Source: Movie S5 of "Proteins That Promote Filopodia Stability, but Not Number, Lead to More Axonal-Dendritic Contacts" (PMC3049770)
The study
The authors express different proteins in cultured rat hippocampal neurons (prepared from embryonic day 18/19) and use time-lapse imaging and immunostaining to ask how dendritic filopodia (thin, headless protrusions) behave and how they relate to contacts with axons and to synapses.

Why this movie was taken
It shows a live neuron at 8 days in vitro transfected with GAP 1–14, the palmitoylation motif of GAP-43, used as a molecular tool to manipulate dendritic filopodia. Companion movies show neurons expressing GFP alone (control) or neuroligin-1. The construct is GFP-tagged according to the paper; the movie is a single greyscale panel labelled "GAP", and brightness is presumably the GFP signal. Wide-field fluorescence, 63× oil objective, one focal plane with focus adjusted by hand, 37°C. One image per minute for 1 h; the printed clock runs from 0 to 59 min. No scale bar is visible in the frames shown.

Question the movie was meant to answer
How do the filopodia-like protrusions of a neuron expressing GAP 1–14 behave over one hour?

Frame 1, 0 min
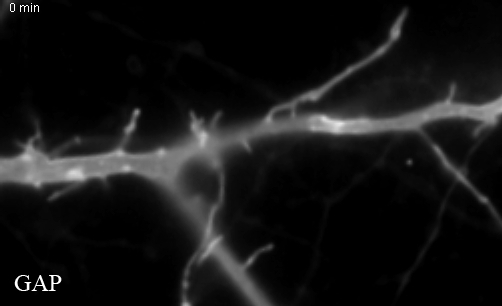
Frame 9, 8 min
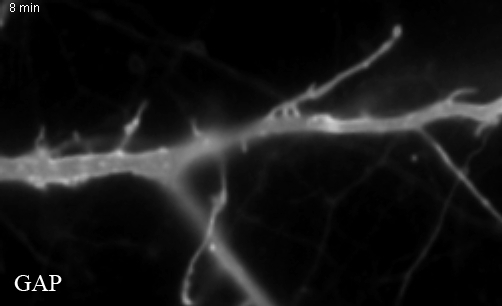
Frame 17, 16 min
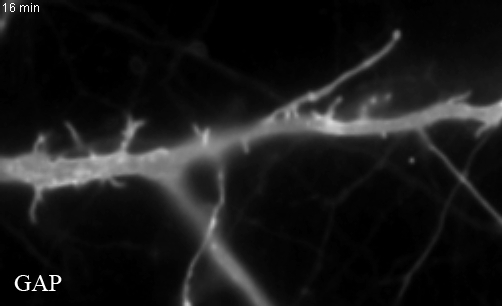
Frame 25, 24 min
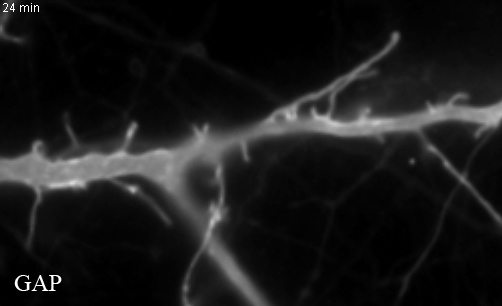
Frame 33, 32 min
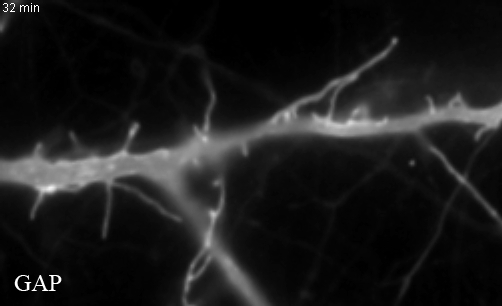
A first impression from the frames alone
A bright punctum marks the site between loss and regrowth of a filopodium. Seen: a short finger stands beside the crossing at 0-5 min and shrinks to a bright dot by about 6-8 min. A dot stays near that place through about 23 min. A new finger emerges there at 26 min and becomes one side of the closed loop by 29-30 min. Inference: the retracted filopodium may leave a parked tip, an adhesion or an actin patch that seeds the next one. That is more specific than filopodia merely regrowing nearby. Alternatives are a filopodium pointing along the optical axis that never retracted, or signal overlap where two membranes cross.

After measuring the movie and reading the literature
Filopodium base flickers, then a finger reappears
In one event on one nerve-cell branch, a thin finger disappears from view, a flickering and fading bright dot stays where the finger was already brightest, and about 20 minutes later a new finger appears within a few pixels of it; the movie cannot tell a lasting or upright finger from a site that seeds new ones.

What cannot be tested comes first. One plane, one label and one event (1 cell, 1 movie) cannot show whether the finger stood upright, whether actin or adhesion sits at the dot, or whether such dots predict regrowth.

What is seen is this. A thin finger lies beside the crossing of a fine process and the lower branch in frames 1-6. It becomes compact in frame 7, and a small dot remains. The dot is real: two to three times the contrast of the shaft in its best frames, unsaturated, and the most persistent of ten places measured on the branch. A new finger appears in frame 27 and closes a loop with the fine process by frame 30.

Two parts of the first reading need changing. The dot is not steady. It fades through frames 8-26 (rho -0.69) and is near the control range in most frames from 19 to 26. Nor does retraction create it. While the finger is still extended, in frames 1-3, its brightest point is already there, with similar excess signal. That argues against a parked tip. When detected after frame 7 it also sits 10-12 pixels from the fine process, which argues against overlap.

The new root lies about 9 pixels from the dot's main position and 5 from its late position, but coincides with the bright part of the old finger in frames 5-6. Reuse of the neighbourhood is supported in this one case; reuse of the same base is not shown.

My preferred account is a lasting filopodium base or stub, seen as a dot when short or upright and as a finger when in plane (about 55%). Flicker does not track the edge sharpness of the shaft or fine process, although fine-process contrast is partly correlated, so focus may contribute to the slow fade. The focus step at frame 54 shows that shaft and loop lie at different heights. One other site flickers and later has a finger over it. Against prediction, a second retraction on this branch left no obvious dot, and 0 of 3 companion movies repeated the sequence by eye.

The source paper's text and Figs 1, 2, 3, 5 and S1 do not report it. Galic and colleagues reported hippocampal actin nodes that persist after filopodial collapse and from which most filopodia emerge. This is one ambiguous, probably ordinary example.

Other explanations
Persistent actin-rich or convoluted membrane node that seeds a second filopodium (about 20%). For: a known structure (PMC4381785). Against or untested: no actin marker, one event, dot near background in most of the last 8 min before regrowth. Overlaps with the stub reading.
Unrelated membrane spots plus an independent new filopodium nearby (about 15%). For: 5-9 px offset, fading dot, and other transient spots on this branch, e.g. (215,265) in frame 12, (223,257) in 23, (234,267) in 29, (226,266) in 39, with no finger seen to follow. Against: none recurs as this site does.
Parked tip or adhesion left by retraction (about 5%). Against: the bright spot was present while the finger was extended and was at neither tip in frame 1.
Crossing overlap (about 3%). Against: when detected in frames 8-25 the dot sits 10-12 px to the right of the thin process centre.
Focus, saturation or splice artefact (about 2%). Against: no saturation, no splice-like frame difference before frame 54 and flicker not tracking edge sharpness.

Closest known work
Nearest, PMC4381785 (Galic 2014, opened): in cultured hippocampal neurons, actin-enriched nodes 'form before filopodia initiation and persist after filopodia collapse'; 89% of filopodia emerge from pre-existing actin patches and the majority of protrusions from nodes, though nodes often yield no filopodium and 60 s sampling misses some. Same: a shaft spot flanking loss and emergence. Differs: actin marker and counts there; one membrane-label spot and no actin evidence here. Left as new: at most reuse of the same spot for a second filopodium in a GAP 1-14 neuron, which one event cannot establish.
PMC9998662 (opened): proposes a MIM and Arp2/3 'hot spot' of dynamic actin at the initial protrusion site; passages read do not address reuse after retraction.
PMC3788765 (opened): hippocampal filopodia protrude repetitively, stated as from different sites, and touch one another; no dot.
PMC5651867 (abstract only): myosin X multi-cycle filopodia with a second extension from the tip; a parked-tip analogue at cell edges.
PMC8960877 (abstract only): filopodia explore 3D space by growth, twisting and buckling, compatible with swinging out of plane.

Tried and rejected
Against the idea that dots predict regrowth: a neighbouring finger near (245,270) on the same branch retracts by frame 7 with no obvious dot, and no finger is seen there until about frames 58-60, after the focus step. So of 2 retractions followed on this branch, 1 left a dot, and the other place later carried a finger without one. A bump near (161,160) is visible in many sampled frames from 1 to 46 without an evident finger. No formal event census was made.
Methods that failed: Gaussian fits to the debris failed, and smoothed centroids were noisy in x. Free Gaussian fits to the dot failed or diverged in many dim frames. Global registration gave shifts of up to 2 px at frame 26 that the debris did not share, so it was not used. Conservation of total signal between finger and dot was indecisive because the region includes shaft edge. The earlier statement that focus plays no part was narrowed after a check: edge-sharpness measures do not track the dot, but thin-process contrast partly does.

